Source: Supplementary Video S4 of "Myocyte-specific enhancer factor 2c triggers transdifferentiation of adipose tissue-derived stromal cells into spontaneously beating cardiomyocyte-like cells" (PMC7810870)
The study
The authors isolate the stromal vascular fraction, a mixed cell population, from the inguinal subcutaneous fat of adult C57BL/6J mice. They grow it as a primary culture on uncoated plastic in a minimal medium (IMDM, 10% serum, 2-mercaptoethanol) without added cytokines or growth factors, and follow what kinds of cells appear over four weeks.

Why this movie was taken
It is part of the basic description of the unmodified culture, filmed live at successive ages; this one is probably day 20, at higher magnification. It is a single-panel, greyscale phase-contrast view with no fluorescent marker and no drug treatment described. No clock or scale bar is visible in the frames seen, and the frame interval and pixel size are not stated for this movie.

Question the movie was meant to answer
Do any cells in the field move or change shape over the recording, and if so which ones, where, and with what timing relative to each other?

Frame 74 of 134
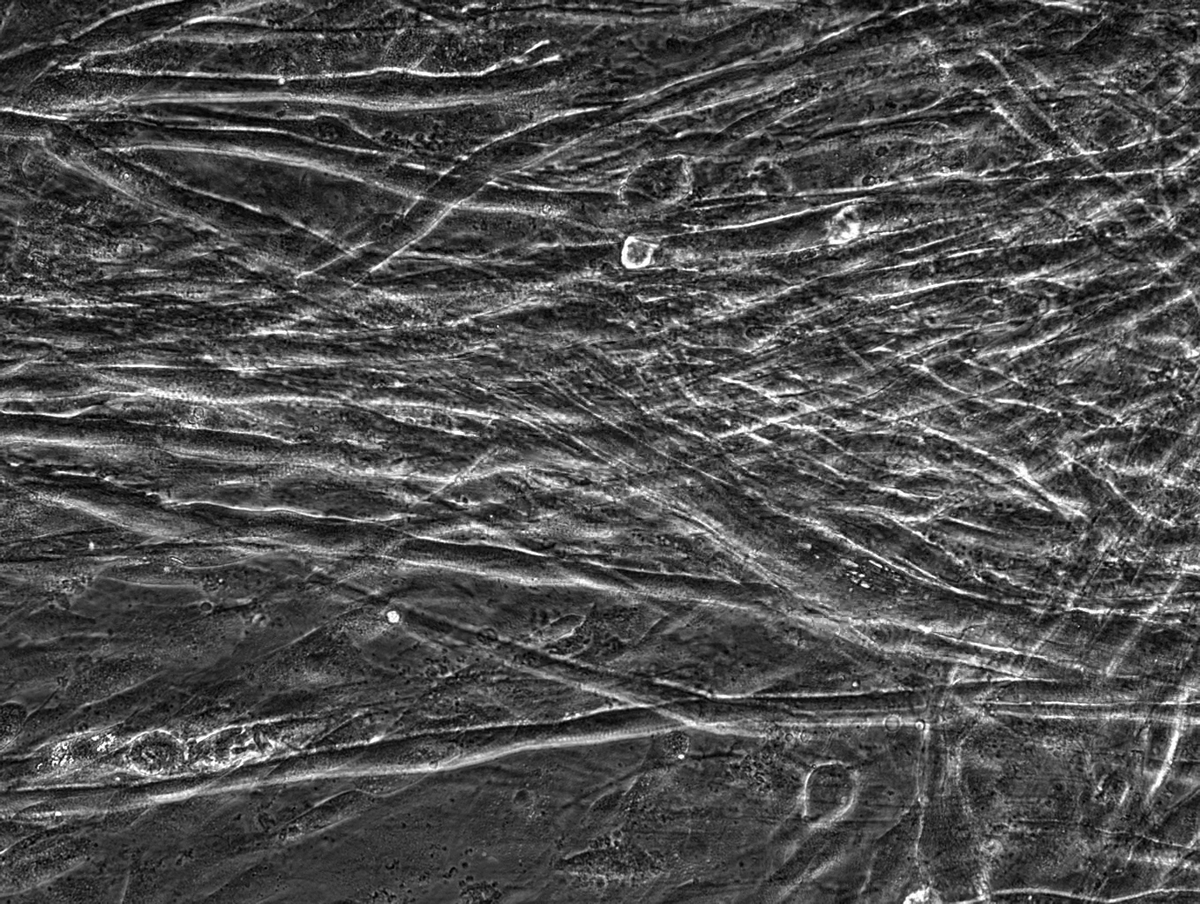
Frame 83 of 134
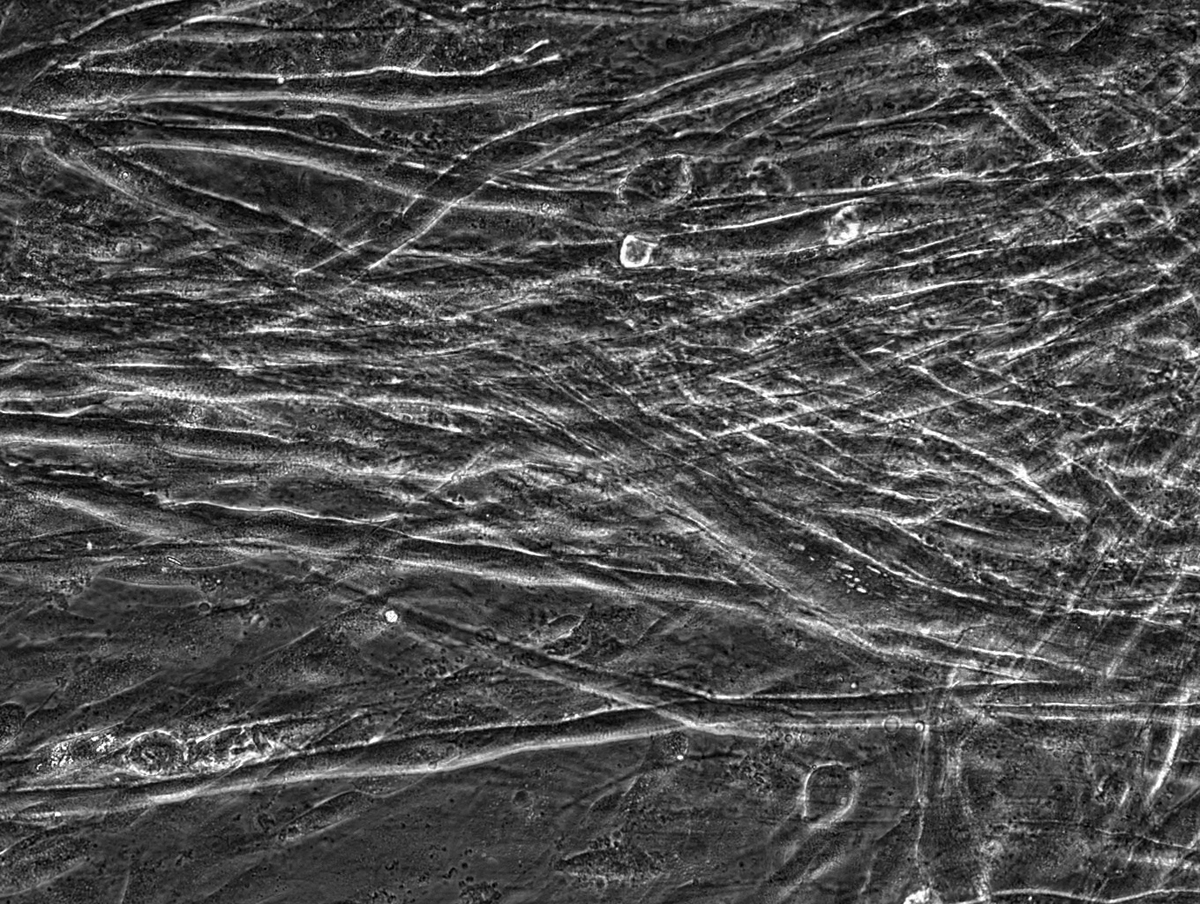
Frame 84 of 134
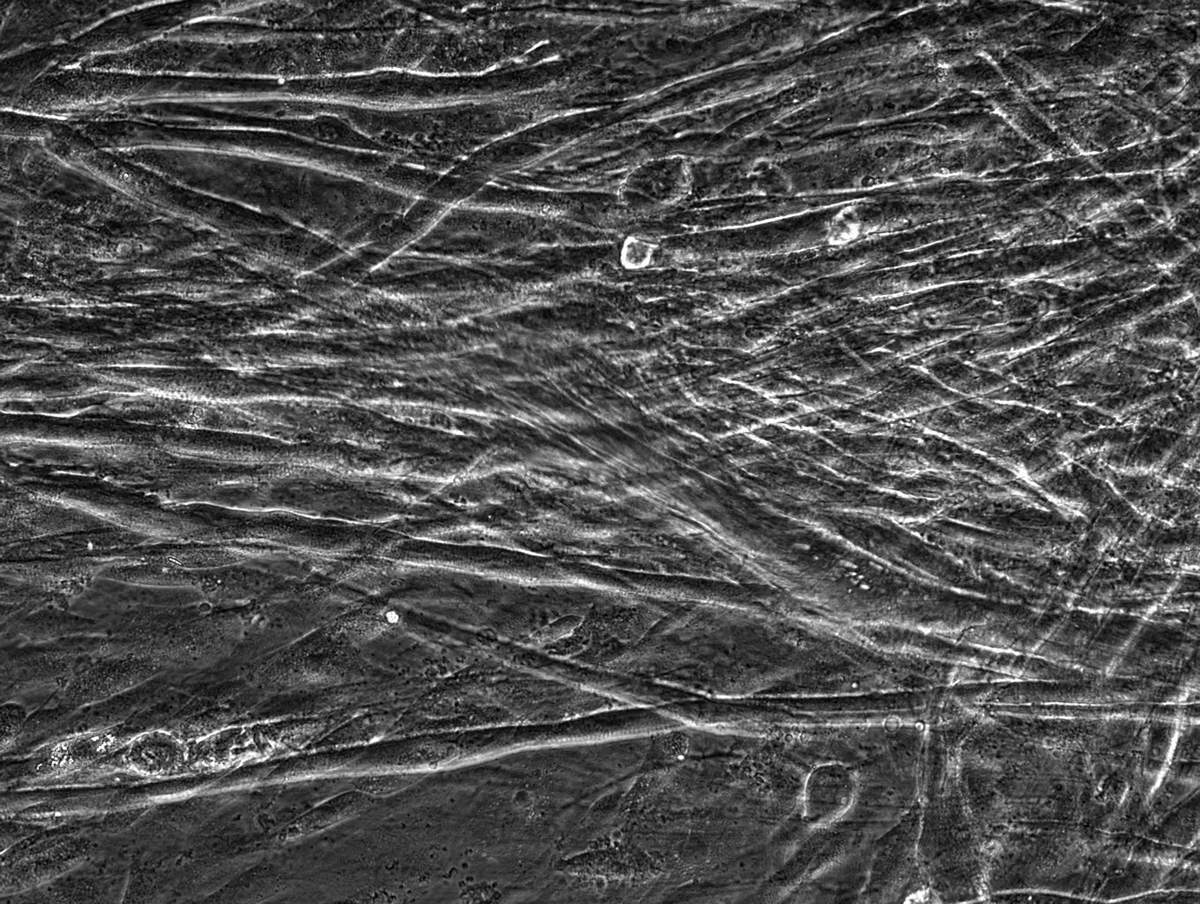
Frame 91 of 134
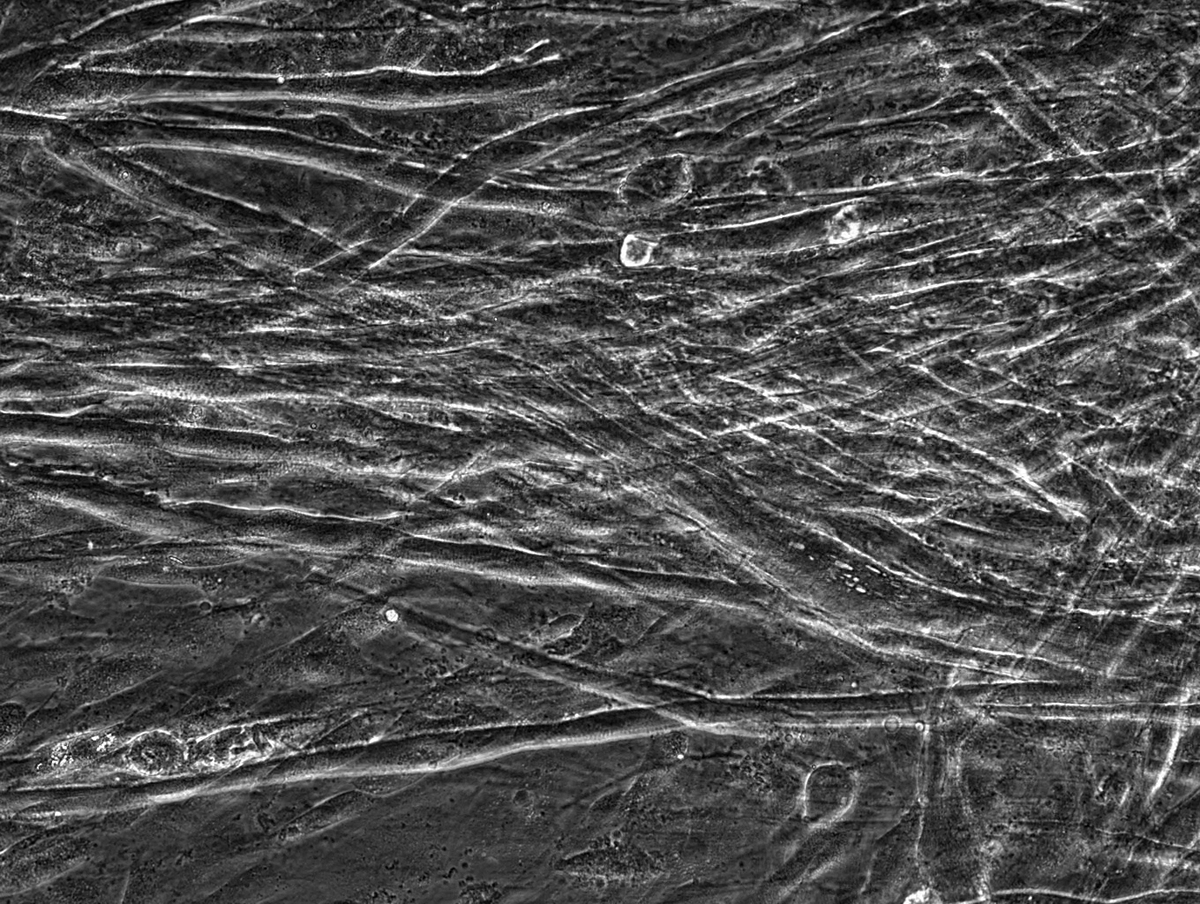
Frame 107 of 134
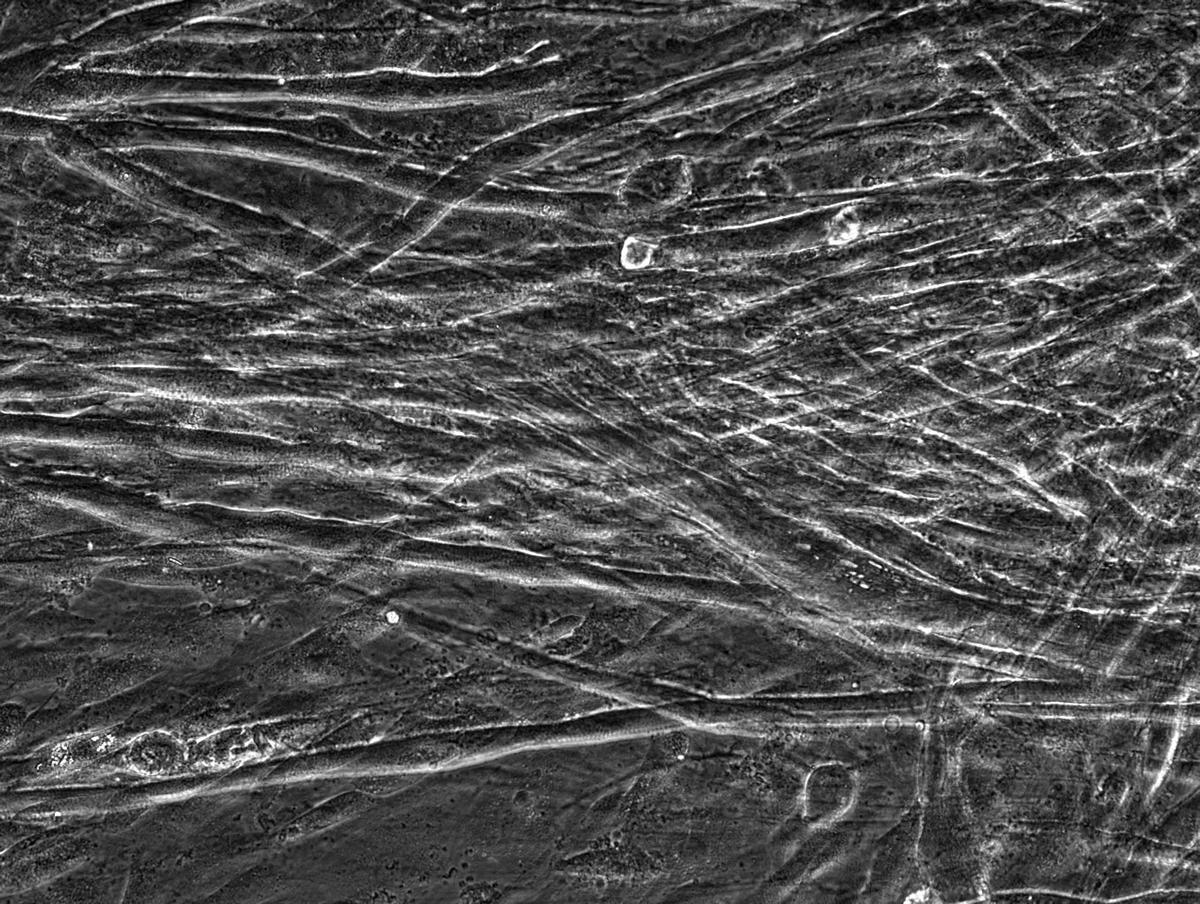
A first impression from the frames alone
Paired activations add up: a second, larger shortening starts before the first has relaxed. By the frame-by-frame notes, the band shortens at 73, relaxes only about a quarter, then shortens again at 77 to about 40 percent beyond the first peak. The same happens at 106 and 110, and at 130 with a further stroke at 132 to 133. The second movement goes in the shortening direction and exceeds the first, so it is not recoil. The first two pairs share a four-frame gap. Established: summation is ordinary in skeletal muscle, while working heart muscle usually resists it because it stays refractory for most of a contraction. Inference: the band is either myotube-like, or immature and heart-like with a short refractory period or triggered after-activity, or contains two cell groups that sometimes fire about four frames apart. This is the best functional clue to cell type in an unlabelled movie.

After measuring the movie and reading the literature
Paired beats pull further by recruiting another strand
In one movie of a beating sheet grown from mouse fat, three contractions appear to restart before the first has relaxed and pull further, and each time a neighbouring strand joins in only on the second pull, whereas whether the original cells also fire twice cannot be told.

A muscle sheet can pull harder on a second beat either because the same cells are re-activated before relaxing or because more cells join. The first reader saw the stronger second pull and favoured summation as a clue to cell type.

Two tests the claim needs could not settle it. Nobody recorded calcium or voltage in this field, so no cell was seen to fire twice. A fit that forbids the original band from contracting again describes the second strokes almost as well as one that allows it, unless most of a large beat is assumed to come from the band.

The movement itself is real, in 3 of 3 pairs. The band relaxes 21, 26 and 9%, then shortens again to end 29-38% beyond its first peak, in the same direction. It is confined to this movie apart from one similar event in S5; S3 and S10 show none.

What is best supported is recruitment. A strand at the lower right shortens 4.4-4.9% in seven beats and 1.8-2.4% in seven others. All three first strokes belong to the weak class and all three second strokes to the strong class. The strand also joins beats that are not paired, so it is not peculiar to pairs. That it is an independently excited cell group is inferred.

The band may contract again too. In a region little affected by the strand it rises from 0.74, 0.68 and 0.94 to 1.23, 1.20 and 1.25, but that region was chosen using the same assumption. Second peaks exceed three of four other large beats; the fourth, at the start of the file with its onset cut off, is as large. I put re-activation at even odds.

Timing must be treated with care. Beat width falls from about 5-6 frames to 1-2 during the movie, with similar narrowing in S3 and S5, as if frames were lost. Frame gaps are not times, and a hidden relaxation is unlikely but not excluded.

The source paper plots related behaviour without comment: Fig. 1j shows calcium re-rising before full decay in five cells together. The passages read speak only of rhythmic, synchronised beating. The motion record and strand recruitment at day 20 remain as new, though both are ordinary muscle behaviour.

The pairs do not identify the cell type. The paper's own figures show cardiac proteins alongside Myod1, Myog and Myf6 transcripts in beating clusters. Per-cell calcium or voltage at a fixed frame rate with paired stimuli would decide.

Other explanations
1. Recruitment only, band relaxing passively: fits as well for k up to 0.6; against, A leads in large beats. 0.35.
2. Re-activation of the same tissue with no added group; the strand merely shortens past a threshold when the band pulls harder. For: the strand also joins unpaired large beats. Against: strand e (x1000,y640) is 1.4-1.65% in large beats 22, 31, 85, against 3-3.5% in small beats, so the pattern is not a scaled small beat. 0.1.
3. Missing frames hide a full relaxation. For: beat widths collapse late in three movies, and frame 119 holds nearly a whole beat. Against: displacement has stopped falling at 77 and 110, and at 132 C is half-risen with A still high; but 132 could also be the rising frame of a new beat. Not excluded; 0.15 that this explains the incomplete relaxation.
4. Recoil, drift, focus: rejected by direction, return to baseline and tracking residuals.
5. Echo between strands: C lags A by about one frame in 3 large beats, 3-4 in pairs. Untested; 0.1, as a mechanism within the above.
6. Skeletal-like versus immature heart-like cells: the movie cannot separate them.

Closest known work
Nearest: PMC7810870 (opened, source). Fig. 1j already shows partly fused calcium activations in five cells. Same: culture and closely spaced activations. Differs: calcium not motion, day 28 not 20. Left as new: the motion record at day 20 and the strand that joins only on the second stroke, 3 of 3 pairs.
PMC4206990 (opened in passages): mouse adipose stromal clusters with mixed cardiac/skeletal phenotype and spontaneously, partly synchronously beating multinucleated tubes that stop without external calcium. Differs: no paired or summed contraction in the passages read.
PMC5290532 (opened in passages): rat SVF beating myotube-shaped cTnI-positive cells; authors say skeletal phenotype still needs inspection. No summation in the passages read.
Summation and recruitment in muscle are textbook knowledge.

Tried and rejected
Went against my reading: (1) constrained fit did not require band re-activation for k up to 0.6, and hardly for pair 3 at 0.8, so I lowered it from 0.8 to 0.5. (2) Frame 1-9 beat is as large as the second peaks, so my earlier 'exceeds large single beats' is narrowed to 3 of 4. (3) Small-beat versus second-stroke strain maps correlate only 0.62-0.76 against 0.88-0.98 for first strokes. (4) No pairs in S3 or S10. (5) Irregular time base. (6) S9 burst calcium does not exceed its single peaks.
Rejected: coarse PC3 as a clean third component (tracking errors in core); group B as cause; converting frames to milliseconds; recoil, drift, focus. Not possible: container frame times; single-cell firing in this field; recruitment in the S5 pair with coarse tracking.

